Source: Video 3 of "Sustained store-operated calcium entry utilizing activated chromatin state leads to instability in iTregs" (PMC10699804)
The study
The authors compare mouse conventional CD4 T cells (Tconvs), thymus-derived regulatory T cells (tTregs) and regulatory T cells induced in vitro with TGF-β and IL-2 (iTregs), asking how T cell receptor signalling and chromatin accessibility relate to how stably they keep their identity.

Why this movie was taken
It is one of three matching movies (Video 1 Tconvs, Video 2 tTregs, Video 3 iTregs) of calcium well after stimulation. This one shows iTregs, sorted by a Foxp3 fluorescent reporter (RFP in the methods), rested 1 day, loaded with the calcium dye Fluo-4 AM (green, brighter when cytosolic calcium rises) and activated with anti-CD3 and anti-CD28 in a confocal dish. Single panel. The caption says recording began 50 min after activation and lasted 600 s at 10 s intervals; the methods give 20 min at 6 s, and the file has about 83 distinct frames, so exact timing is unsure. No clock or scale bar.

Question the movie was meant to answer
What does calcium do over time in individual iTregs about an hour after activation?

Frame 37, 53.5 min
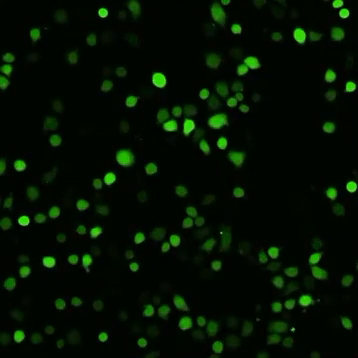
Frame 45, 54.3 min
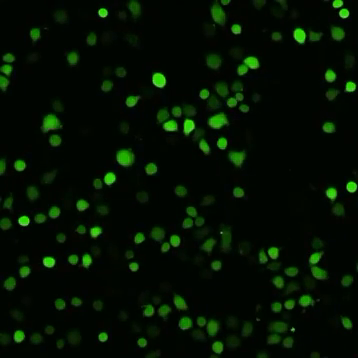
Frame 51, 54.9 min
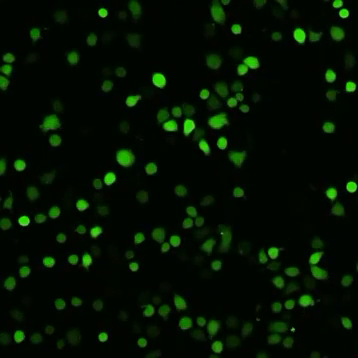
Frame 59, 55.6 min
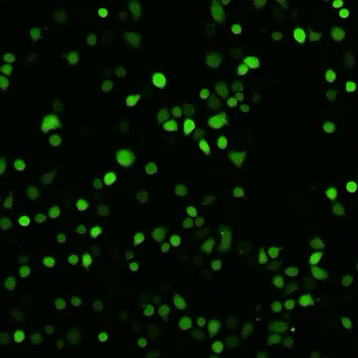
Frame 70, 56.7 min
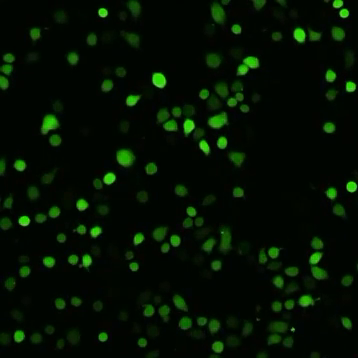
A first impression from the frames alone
Protrusion precedes the calcium rise in several separate cells, not only the left-side one. The notes treat protrusion before calcium as a one-cell observation, but re-reading the sheets gives more examples. The left-side cell has a foot by about 53.8 min and rises near 54.2. The pair member shows a fine side process by about 54.0-54.3 and makes its second rise at 55.7-56.1. The cell beside the upper cluster grows a point by about 54 and rises near 54.8. A left-centre round cell already has a pointed side minutes before it brightens near 54.9. New membrane contact with anti-CD3 or the dish could re-engage receptors or mechanosensitive channels and trigger late calcium, which would make edge probing a source of the asynchronous switching (inference). Other cells protrude with no rise, so chance is a real alternative, and lags vary from under a minute to minutes.

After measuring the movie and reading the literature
Some iTregs extend a process before calcium rises
In the movie of lab-made regulatory T cells, all four cells named by the first reader put out a small process before their calcium rose, but most processes were followed by no rise, and whether the order exceeds chance depends on how it is measured.

First, what could not be tested: contact with the antibody, membrane shape independent of the calcium dye, an actin block, a ligand-free surface, and a second iTreg movie. Without these, cause and mechanism are open.

What is seen: 4 of 4 named iTregs put out a process before their calcium rises. The left cell's faint foot steps up at frames 37-40 while its body dims, then the body brightens nearly fourfold at frames 42-45. The left pair member grows a fine process about two minutes before its second rise. The tailed cell has its tail by frame 30-37 and brightens at 49-51; the left-centre cell grows a point before its rise. The bodies are flat or falling when the processes appear, so extra brightness does not reveal them.

Does the order beat chance across the field? The answer depends on method. The first scoring put a protrusion shortly before 18 of 47 rises, against 5.7-10.9 expected, with no excess after. Conservative onsets left 13-14, with p from 0.03 to 0.27, and excluding the named cells removed significance. Label-hidden scoring gave 6 of 36 against 1 of 36, p=0.11. A zone scaled to cell size gave 11-18 of 41-45 against 5.7-9.9, below p=0.05 in 7 of 8 related scorings; processes further out gave no association. A weak link at the cell edge is plausible, not established.

It is not a rule. Only 13-19 of about 133 protrusions are followed by a rise, 33 of 56 protruding cells never rise, and 15 of 38 rising cells have no scored protrusion.

The sister movies do not settle it. By eye Tconvs and tTregs are round. A fixed pixel ring put Tconv precedence at chance, but those cells are smaller on screen. Scaled to size, 9-12 of 77-79 Tconv rises are preceded, against 6.3-8.3, p=0.08-0.31, so a cell-type contrast is not shown. tTregs hardly rise. Processes one to two radii out are commoner in the iTreg movie (45 of 108; 35 of 103 at matched scale) than in Tconv (11 of 95) or tTreg (6 of 107), one movie each.

The paper plots intensity, not shape, in the figures and passages I opened. Protrusive contact before calcium is known for T cells on bilayers (PMC10036606), and calcium acts back on synaptic actin (PMC4956410). What is left as new is a handful of late iTreg examples. Interference reflection with calcium, on coated and uncoated glass, would decide.

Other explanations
(a) Contact made by the process re-engages anti-CD3 and triggers the rise in a subset. For: order in 4 of 4 named cells, plate-bound ligand, known contact-before-calcium sequence. Against: mostly unrewarded protrusions, no association for far processes, no contact image. About 0.15.
(b) Chance in a mobile population, plus selection of examples. For: p=0.15-0.45 in the within-cell nulls on strict onsets, label-hidden p=0.11. Against: p<0.05 in 7 of 8 near-edge scorings, though these share the data and are not independent. About 0.2.
(c) Outline or brightness artefact. For the named cells unlikely, because processes appear while bodies are flat or falling. For the automatic near-edge score it remains possible: small body movement also changes the edge, as the large change on recentring Tconvs shows (60 to 38 cells). About 0.07.
(d) Focus or shape change brightens the core. Cannot readily give the 3.7-fold jump of the left cell; could add to 20-40% rises. About 0.03.
(e) Mechanosensitive channels: untested.

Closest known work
Nearest: PMC10036606 (opened): T cells on bilayers make searching and scanning microvillar contacts, then calcium, which marks the onset of spreading; Jurkat-derived and Fluo-4-loaded primary CD8 cells. Same: protrusive contact before calcium, and non-signalling cells also make contacts. Differs: first contact, TIRF-resolved submicrometre contacts, not iTregs or late repeat rises. Left as new: only 4 named iTreg examples about an hour into stimulation, with larger processes and no contact measurement.
PMC4956410 (opened at passages): CRAC calcium entry drives synaptic actin, with proposed feedback. Same: actin-calcium coupling. Differs: Jurkat synapse, no per-cell protrusion-to-rise timing.
PMC7991639 (opened at passages): spreading geometry did not change calcium responses to soluble anti-CD3 in a T cell line; a caution against shape as trigger.
PMC6685976 (abstract only): traction forces evoke Piezo1 calcium flickers.

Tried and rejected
My earlier statement that iTregs are by far the most protrusive (61%, 9%, 3%) used a fixed pixel ring, unequal cell sizes and only 36 distinct frames of Video 2. With 73 frames each it is 73 of 127, 9 of 101, 3 of 109. With the ring scaled to cell radius the near edge does not separate iTregs (69 of 117) from Tconvs (60 of 98); recentring gives 66 of 117 and 38 of 98. Only processes 1-2 radii out do: 45 of 108 (35 of 103 with the movie shrunk to matched scale), 11 of 95, 6 of 107. The claim that Tconv rises show no preceding edge change is withdrawn: it too depended on the fixed ring. A check also plotted wrong cells (label off by one; fixed). Label-hidden scoring was by one reader who knew some cells, with some cells used twice.

